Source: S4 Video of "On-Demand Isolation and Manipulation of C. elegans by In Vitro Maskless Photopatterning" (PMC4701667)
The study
The authors project UV light patterns through a microscope to cure a hydrogel (PEG-DA) directly on NGM agar culture plates, building small structures for C. elegans experiments before or during imaging.

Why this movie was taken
It is an example from the maze test. T-shaped channels (130 µm deep) with hydrogel walls were built on agar, and adult hermaphrodite worms were put into the entrances. Each maze has two terminal ends, each with a circular region; a choice was scored when 80% of the body was inside one of these. The mazes had no cover. Trials were run without food or with liquid E. coli OP50 at one end; which kind this clip shows is not stated. The strain is not given. The view is a single greyscale panel with no fluorescent marker. Ripples in the background are described as part of the agar surface. Scale bar 150 pixels (no micrometre value given); frame interval not stated and no clock printed.

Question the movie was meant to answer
How does a worm placed in the T-shaped maze move, and where does it go during the clip?

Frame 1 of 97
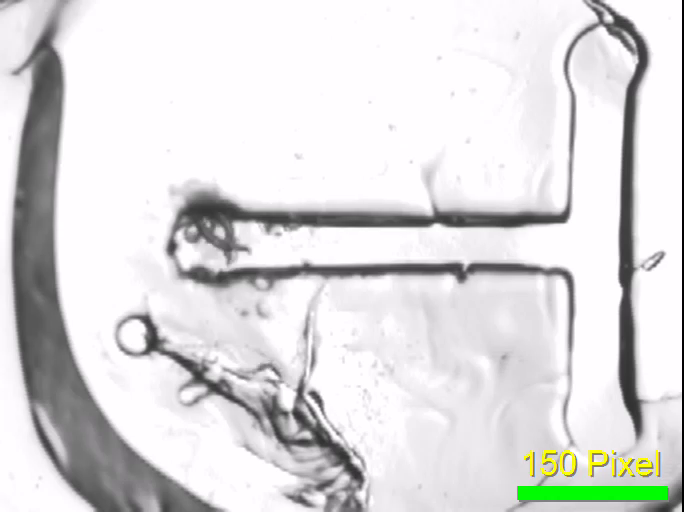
The animal under test is an adult *C. elegans* hermaphrodite, which crawls on agar by passing dorsoventral bends along its body. Motor neurons contract body-wall muscle on one side while relaxing the other, against a pressurised, elastic cuticle. Thin water films hold the worm to the surface, so the bends grip and push it forward. Head sensory neurons, including AWC and ASE for food-related odours and salts, are known from other work to bias reversals and turns, and touch neurons respond to contact. The hydrogel walls narrow this search to one path along the stem, then a left-or-right choice at the junction between two arms with rounded ends. Whether either arm holds OP50 is not stated, so an eventual choice cannot by itself be called attraction to food.

At the start, the stem beyond the entrance, the junction and both arms hold no visible worm. Dark, looped, slender bodies fill the entrance chamber, with tapered tips pointing into the stem. The overlapping loops suggest more than one worm, or one tightly coiled animal; the contrast cannot separate them, nor tell head from tail. Tight bending probably reflects recent handling and confinement, but one still frame cannot show whether anything is already crawling.

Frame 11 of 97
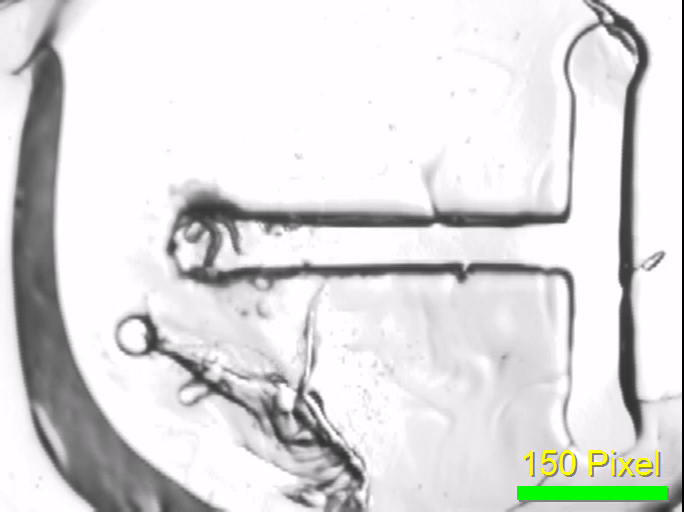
The worm bodies are active: the tangle at the entrance opens out, so they can bend freely and are not stuck in the coil seen at the start. One tapered end, at first pointing toward the stem, curls and sweeps across the chamber early on, touches or nearly touches the opposite wall about midway, then roughly holds that pose. The neighbouring end curves away from the stem more gradually and ends up lying almost alongside it.

Both bodies still converge at the same side wall, so this muscle bending reorients them without carrying anything down the stem, which remains empty, as do both arms. Probably the bends are exploratory, with wall contact limiting them. The sweeping end has a pale tip ahead of darker body, as a clear pharynx ahead of a granule-filled intestine would give, so it is probably a head; the neighbouring end stays dark almost to its point. Nose-touch neurons can trigger withdrawal in other assays, but the pale tip stays at the wall and no withdrawal is visible. The two separated ends fit two worms, though one worm's head and tail remain possible.

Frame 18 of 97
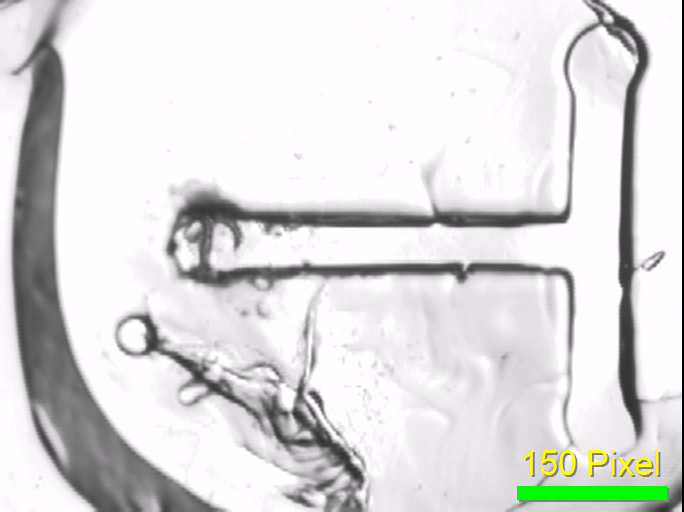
The worm bodies keep bending inside the entrance chamber without making headway, so this is still posture change and not travel. The body crossing the chamber keeps its curve at first, then straightens quickly past mid-interval until it spans almost wall to wall. The neighbouring end, meanwhile, bows toward the stem and hooks its tip back. Straightening probably means that the muscle contraction holding the bend has eased or passed along the body, with cuticle elasticity helping. The opposite wall probably now braces that end. Crawling needs bends that travel along the whole body, and most of it is hidden at the side wall, so a propagating wave cannot be confirmed.

The stem and both arms remain empty, so no choice has begun. Outside the maze, a thin loop at the torn agar rises and flattens repeatedly. That rhythm favours a stray worm flexing there, though a shifting liquid edge remains possible, and either way it is not part of the choice test.

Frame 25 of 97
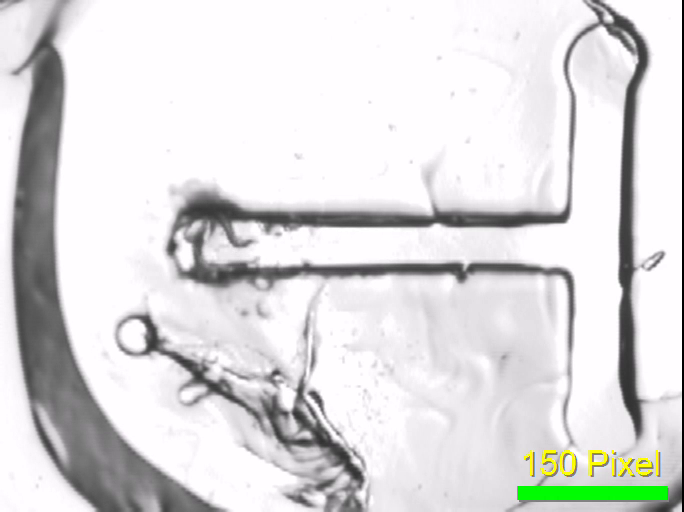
One worm starts to crawl: the body that spanned the chamber now slides its front out along the opposite wall toward the stem, covering close to half a body length, while its rear draws clear of the side wall. It holds straight at first, then bows from mid-interval as its front turns along the wall. The wall probably redirects the advancing end, as a body pushing forward against a barrier slides along it. Because the rear leaves as the front advances, this is travel and not only a change of posture, although the animal has not yet left the chamber. The thin, pale leading tip fits the probable head seen earlier.

The neighbouring end swings from its hook into an outstretched S-like curve reaching toward the stem, so neighbouring segments bend in opposite directions. That is the alternating dorsal and ventral contraction crawling needs, but its base stays at the side wall. The gap now opening between that base and the crawling worm's rear strongly favours two animals. The rest of the stem and both arms remain empty.

Outside the maze, the loop at the torn agar keeps rising and flattening.

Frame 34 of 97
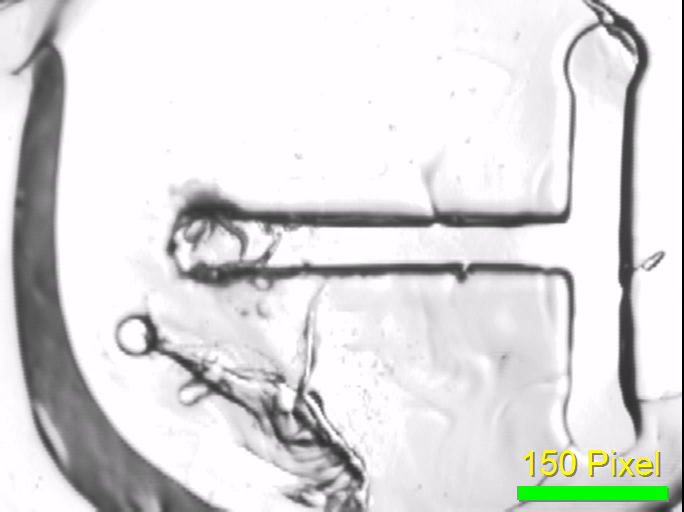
One worm keeps feeding itself along the opposite wall toward the stem. The segment that crossed the chamber shortens and disappears as the rear is drawn down onto that wall, so the trailing body follows the path of the front, and the whole animal comes to lie along one wall. Late and quickly, the leading end lifts off this wall and slants across the mouth of the stem. A smooth wall can serve as a guide and a surface to push against, and the turn away from it probably reflects a new dorsal or ventral contraction at the front. As it lifts, the leading end shows a pale tip with an abrupt step to darker body, the look of a pharynx ahead of the intestine, so this is probably a head and the worm is crawling forward.

The neighbouring end instead curls from its outstretched S into an arc across the chamber, still based at the original side wall. With the advancing body no longer joined to that base, two worms are very likely, though contact along the dark walls could hide a link. Neither has reached the junction, so no choice has been made.

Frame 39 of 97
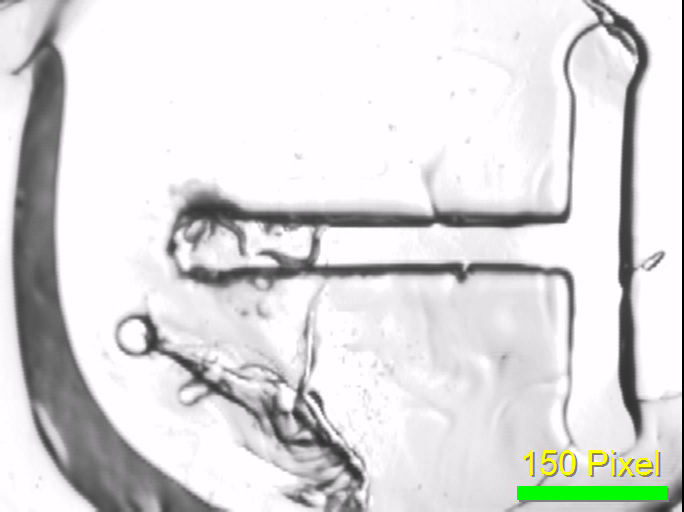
One worm crawls into the stem, and a travelling bend can now be followed along its body. The leading end curls over and comes down to the wall it had left, forming an arch. The front then slides along that wall while the arch stays in nearly the same place and flattens, so the body passes through its own bend. Relative to the worm, the bend moves backward. That is what motor neurons produce by activating dorsal and ventral muscle in sequence, with the agar film resisting sideways slip. Late on, the front swings quickly across the stem to the opposite wall, and a thin trailing tip comes free of the wall near the stem mouth.

With both ends of this animal visible, the neighbour, still arched from its original wall, must be a separate worm, which settles the earlier doubt. The leading tip is pale with an abrupt step to darker body, while the trailing tip tapers and stays dark almost to its point. That pairing fits a head in front and a tail behind, and so forward crawling. The junction lies well ahead, and no choice has been made.

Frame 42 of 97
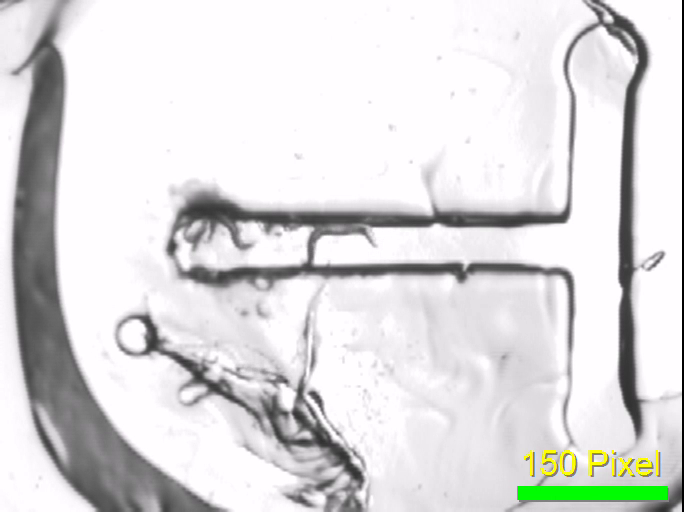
The worm keeps crawling down the stem, feeding its body through a bend that stays nearly fixed on the agar. The front turns along the wall it has just reached and advances beside it, while the trailing part shortens and is drawn into the dark opposite wall. The segment crossing the stem barely shifts, so the rear is following the front's path, as worms crawling on agar with little slip are known to do (PMC3391229). Late on, the front turns off the wall toward the stem's midline. This turn has the same sense as the one that brought it alongside, so one side's muscle contraction probably makes a single broad bend, with the wall flattening its crest. The trailing bend has the opposite sense, as alternating dorsal and ventral waves require.

The leading tip is slender but stays pale, with the same sharp step to darker body, which keeps it the likely head. The neighbour curls its tip slightly stemward without leaving its wall. The junction is still ahead, and no choice has been made.

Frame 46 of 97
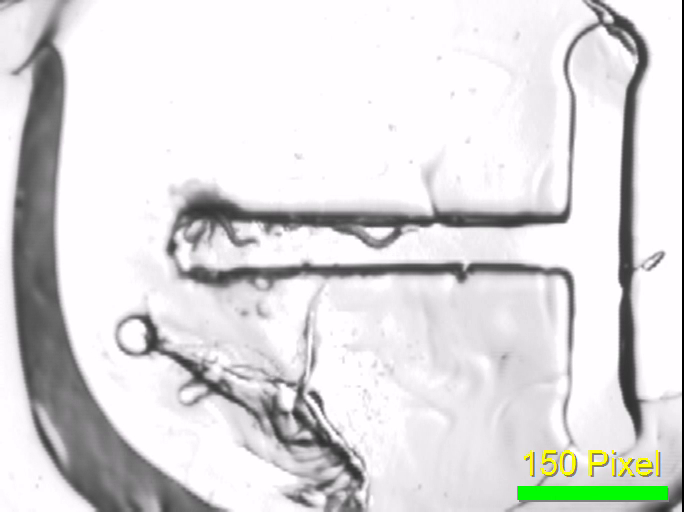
The worm crawls on down the stem and makes its next bend without help from the opposite wall. Its rear leaves the far wall early and is drawn along the near one. Its front heads out across the stem, then curls back before touching the other side, and the tip ends up at the near wall again. The direction therefore changes in open channel, probably because the motor circuit switches contraction from one side's muscle to the other's, not because the wall deflects the front. Once formed, this trough stays nearly fixed on the agar while the body feeds through it, again showing low slip.

The leading tip holds its pale look and abrupt step to darker body through each posture, so movement blur does not explain it. A pharynx ahead of a granule-filled intestine does, which supports forward crawling. The neighbour only stretches its tip slightly stemward. The junction is still ahead, and neither arm has been chosen.

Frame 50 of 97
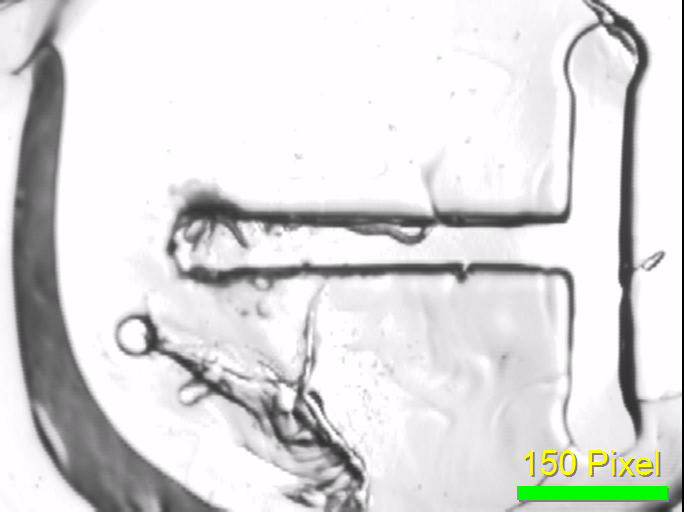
The worm completes roughly one more undulation and gains a little ground along the same wall of the stem. Its front turns off the wall early and sweeps out into open channel while the crest behind it stays nearly fixed. Then, late and quickly, it curls back to the wall, forming a new trough ahead of the old one. This repeat of the earlier posture, one step further on, probably reflects alternating dorsal and ventral activation at the front, with each bend passed to the muscle behind.

The older trough holds its place at first but then flattens toward the wall, so the rear does not copy the front's path exactly. Some sideways slip or wall contact probably reduces that bend, which qualifies my low-slip reading. The pale leading tip makes the widest swings, modestly strengthening the case for a head and forward crawling. The neighbour unhooks and straightens its tip without leaving its base. The junction is still ahead, and no choice has been made.

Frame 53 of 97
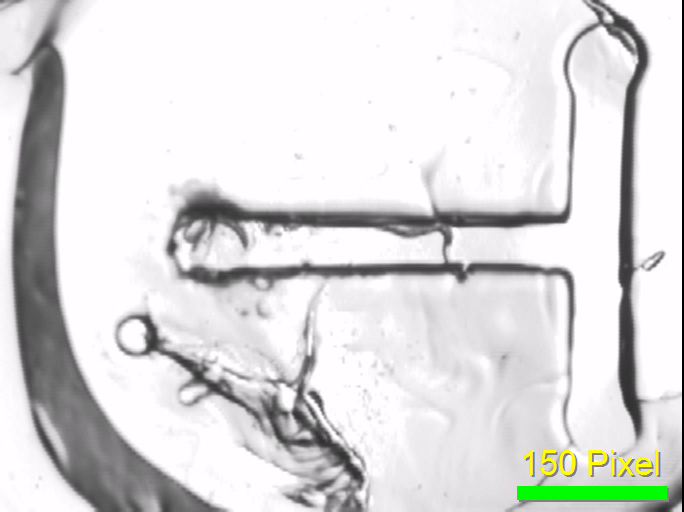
The worm carries its next bend right across the stem instead of curling back to the near wall as in the last two cycles. Its front emerges along that wall, turns sharply away, and in the final step spans the channel to touch or nearly touch the opposite side. Probably the muscle on one side contracts longer or more strongly at the front, making a deeper steering bend. The crossing segment already curves slightly the other way, fitting the next dorsoventral switch.

Behind it, the trough flattens first, then stays nearly fixed while the trailing end is drawn forward along the wall. The body is therefore feeding through this bend, with some loss of depth, as the mix of grip and slip described earlier would give. Much of this stroke goes sideways, so progress along the stem is modest.

The neighbour changes little and keeps its base. Outside the maze, the slender body flexing at the torn agar draws itself into an adjoining slit, which identifies it as a stray worm and not a liquid edge. The junction is still ahead, and no arm has been chosen.

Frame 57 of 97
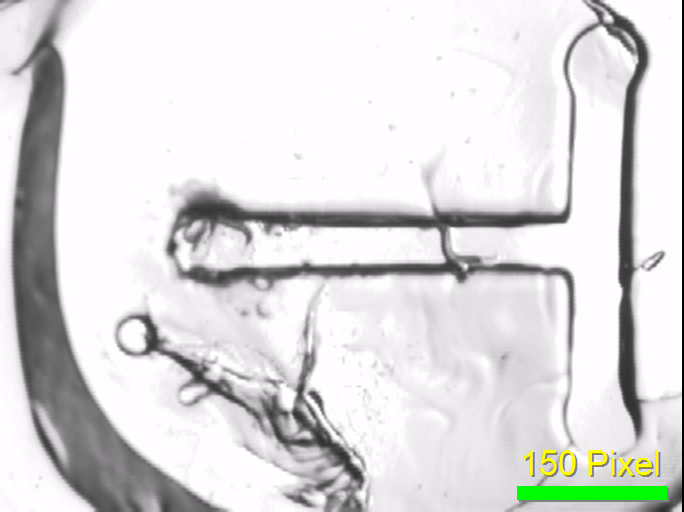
The worm converts its sideways stroke into clear progress toward the junction by bending the opposite way at the far wall. Its front reaches that wall first, turns along it by mid-interval, then extends stemward, covering roughly two-fifths of the remaining distance. The new turn continues the slight counter-curve seen earlier, so a dorsoventral switch in muscle contraction probably drives it. The wall, which is notched here, may also deflect the front, but the tip now lies slightly off it, so wall pressure alone is a weaker explanation.

The crossing segment barely shifts yet becomes thicker as the trough behind is drawn along the near wall and vanishes against it. Wider mid-body is therefore following the slender front through the same path, with better grip than in the previous cycle. The leading tip is again pale ahead of darker body, which keeps forward crawling the likelier reading.

The neighbour stays at its base. The leading worm is still in the stem, so neither arm has been chosen.

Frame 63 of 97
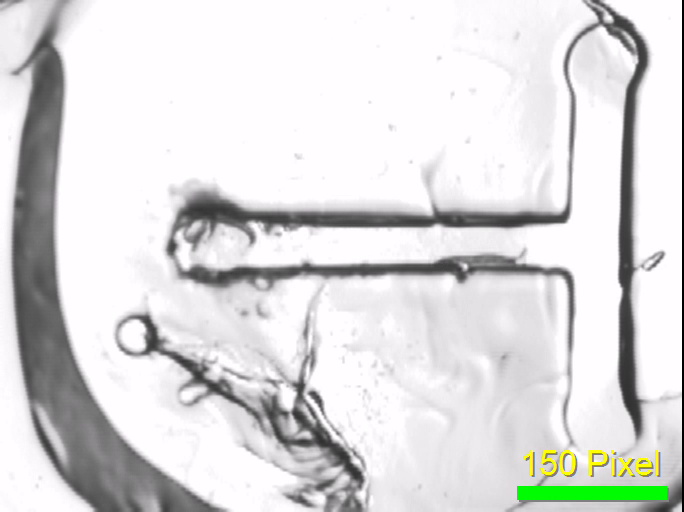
The worm draws its whole body onto the wall it had reached and glides along it toward the junction, covering roughly two-fifths of the remaining distance. Its rear comes free of the opposite wall by mid-interval, and the crossing segment shortens in place until the tail-like tip passes the bend. The rear has therefore followed the front's path, again with little slip.

The body now lies almost straight, yet it kept advancing, so full-width bends are not needed. Probably shallow dorsoventral waves continue, flattened by the wall, which also resists sideways slip. The pale front still swings: it lifts off early, returns to the wall, then lifts again at the end. These swings, leading a slender trailing tip, favour forward crawling with head-first sampling, though what the head senses is unknown.

The neighbour stays at its base. Following this wall could steer the worm toward the adjoining arm, but the latest lift points away from it. Neither arm has been entered.

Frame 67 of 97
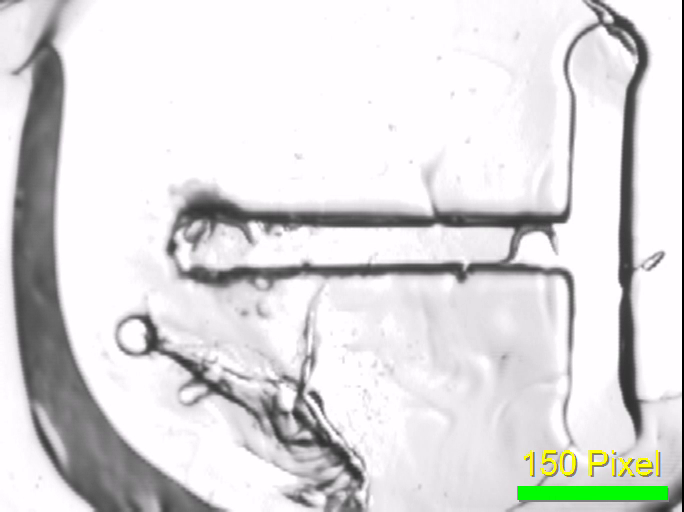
The worm goes back to full-width undulation and brings its front almost to the mouth of the junction. The front's lift off the wall deepens into a near right-angle turn, reaches the opposite wall by mid-interval, runs along it, then bends off it. These last two turns have the same sense, so one side's muscle probably holds a single broad bend whose crest the wall flattens, as happened earlier in the stem. The first turn has the opposite sense, as dorsoventral alternation requires.

The crossing segment barely shifts, tilting slightly, while the rear is drawn along the near wall. The body is again following its front with little slip. Leaving a wall that led straight to one arm shows that wall contact does not dictate its route, and the tip's aim may be just another swing.

The neighbour swings its tip stemward from its base. Well behind the leader, a tiny projection appears at the near wall; it could be another worm's tip, but is too small to identify. No arm has been entered.

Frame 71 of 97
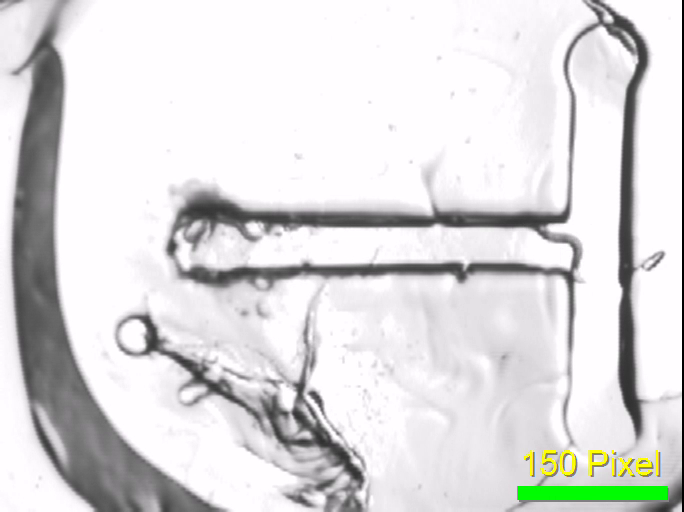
The worm crosses into the junction and turns toward one arm, with its pale tip now just inside that arm's mouth. Its front first bends outward, reversing the broad curve held against the stem wall, and reaches into the open junction by mid-interval. It then turns sharply the other way and passes close to the corner. This alternation happens in open space, so a dorsoventral switch in muscle contraction probably steers the turn, though corner contact may now guide the tip.

Behind it, the rear pulls free of the notched wall and is drawn along the opposite one, still following the front. The arm it faces adjoins the wall it left earlier, so that departure did not predict its direction. Whether a food cue or the usual bending rhythm set the turn is unknown, and most of the body is still outside, so no choice can be scored.

The neighbour curls its tip back into a tight loop at its base.

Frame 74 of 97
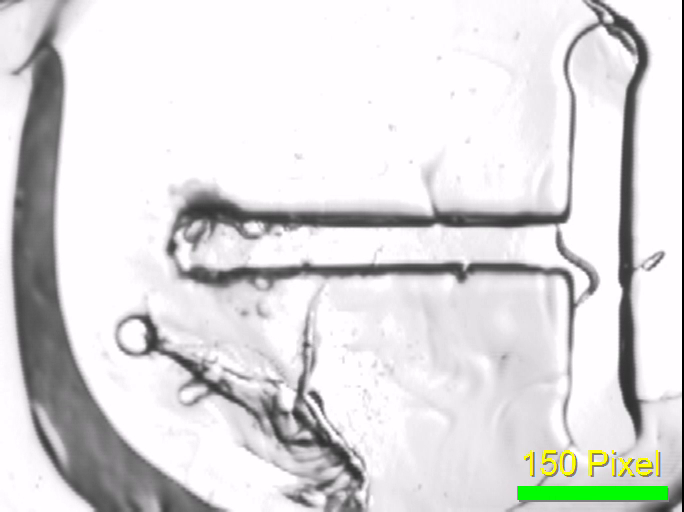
The worm commits its front to the arm it was facing, but first swings away from the corner and reaches into the open cross-channel. The front then bends back toward the arm and ends sharply hooked, its pale tip touching or nearly touching the arm's inner wall. This outward-then-inward sequence fits another dorsoventral switch in muscle contraction. Because the front left the corner and made its deepest turn in open channel, corner contact alone cannot explain the steering.

Behind it, the earlier crest flattens and shifts back from the junction, while the tapering rear is drawn along the stem wall almost to its end. The body therefore slips sideways as it advances, following the front less exactly than on the straight stem. Brief bracing against the corner may have helped push it forward.

Part of the body still spans the stem mouth and the circular end is well ahead, so no choice can be scored. The neighbour barely moves.

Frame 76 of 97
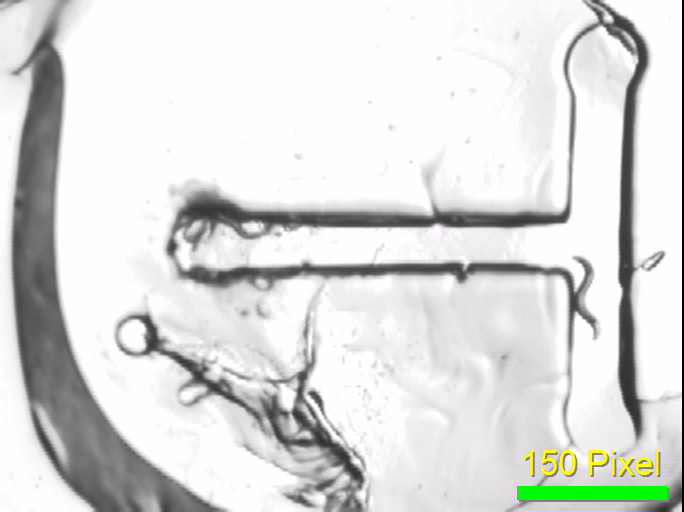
The worm pulls its whole body out of the stem and feeds most of it into the arm, so the turn is now real travel and not just a head swing. Its front reaches the arm's inner wall, bends away from it first into open channel, then begins curving back along the arm's length. These opposite bends fit continued dorsoventral alternation at the front. The wall probably gives extra purchase where the body touches it.

Both the crest in the open cross-channel and the bend at the wall stay nearly fixed while the rear leaves the stem's far wall and follows into the crest, ending as a hook just outside the stem mouth. The good grip has therefore returned, suggesting that the slip during the corner turn was brief.

The worm advances without visible withdrawal after touching the wall. The circular end still lies ahead, so no choice can be scored. The neighbour barely changes.

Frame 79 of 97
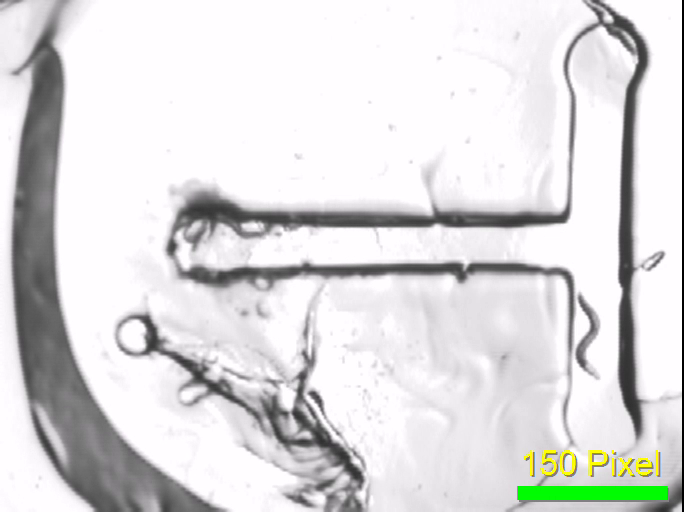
The worm now crawls steadily down the arm with its whole body inside, gaining close to half its bent length at an even pace. Its front finishes curving back toward the inner wall, makes a trough beside it, then swings outward again, completing roughly one undulation. Each bend stays nearly fixed on the agar while the body feeds through it: the crest made by the front is now occupied by mid-body, and the slender rear passes the old wall contact and straightens. The muscle wave is therefore moving backward along the worm about as fast as the worm moves forward, so slip is small.

By the end the body appears clear of both walls. Ordinary dorsoventral waves gripping the agar film are thus enough, and my suggested wall purchase is at most a brief help. The leading tip stays pale over roughly an eighth of the body and then darkens abruptly, while the rear darkens smoothly from its point, as expected for a head in front and a tail behind.

That tip is level with the start of the circular end, but almost all of the body is still short of it, so no choice can be scored. The neighbour barely changes. Behind in the stem, a bending thread about a quarter of the leader's length leaves one wall and reaches the other; a young larva would fit.

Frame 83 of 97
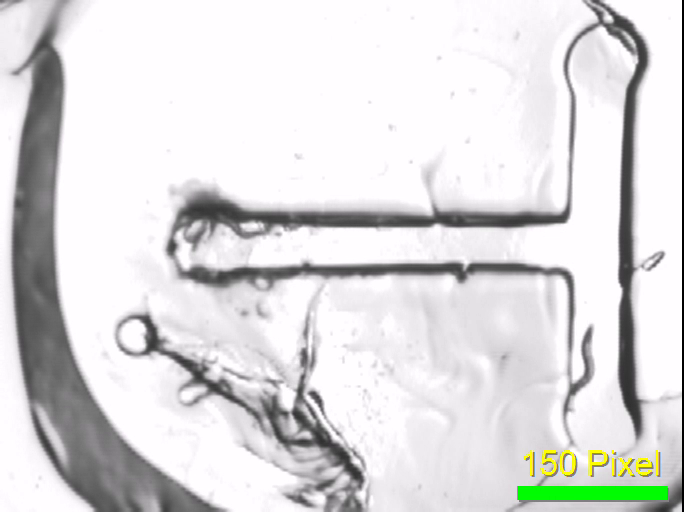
The worm steers its front back to the arm's inner wall and follows it into the edge of the circular end. Its outward swing reverses early in open channel, then deepens quickly into a sharp hook onto the wall. Because the reversal starts before contact, a dorsoventral switch in muscle contraction probably drives it. The wall then seems to redirect the front, which slides along it, partly hidden by the wall's dark edge, with what may be its tip just showing.

The new crest holds its place as the body feeds through it. The older bend beside the inner wall also stays put but becomes shallower, and the slender rear straightens as it is drawn forward. Slip along the path therefore remains small.

Both ends advance noticeably less in the last step. This could be brief wall resistance, head sampling or slowing near food, and one short step cannot separate them. No withdrawal is visible. Most of the body is still outside the circle, so no choice can be scored. The neighbour barely changes.

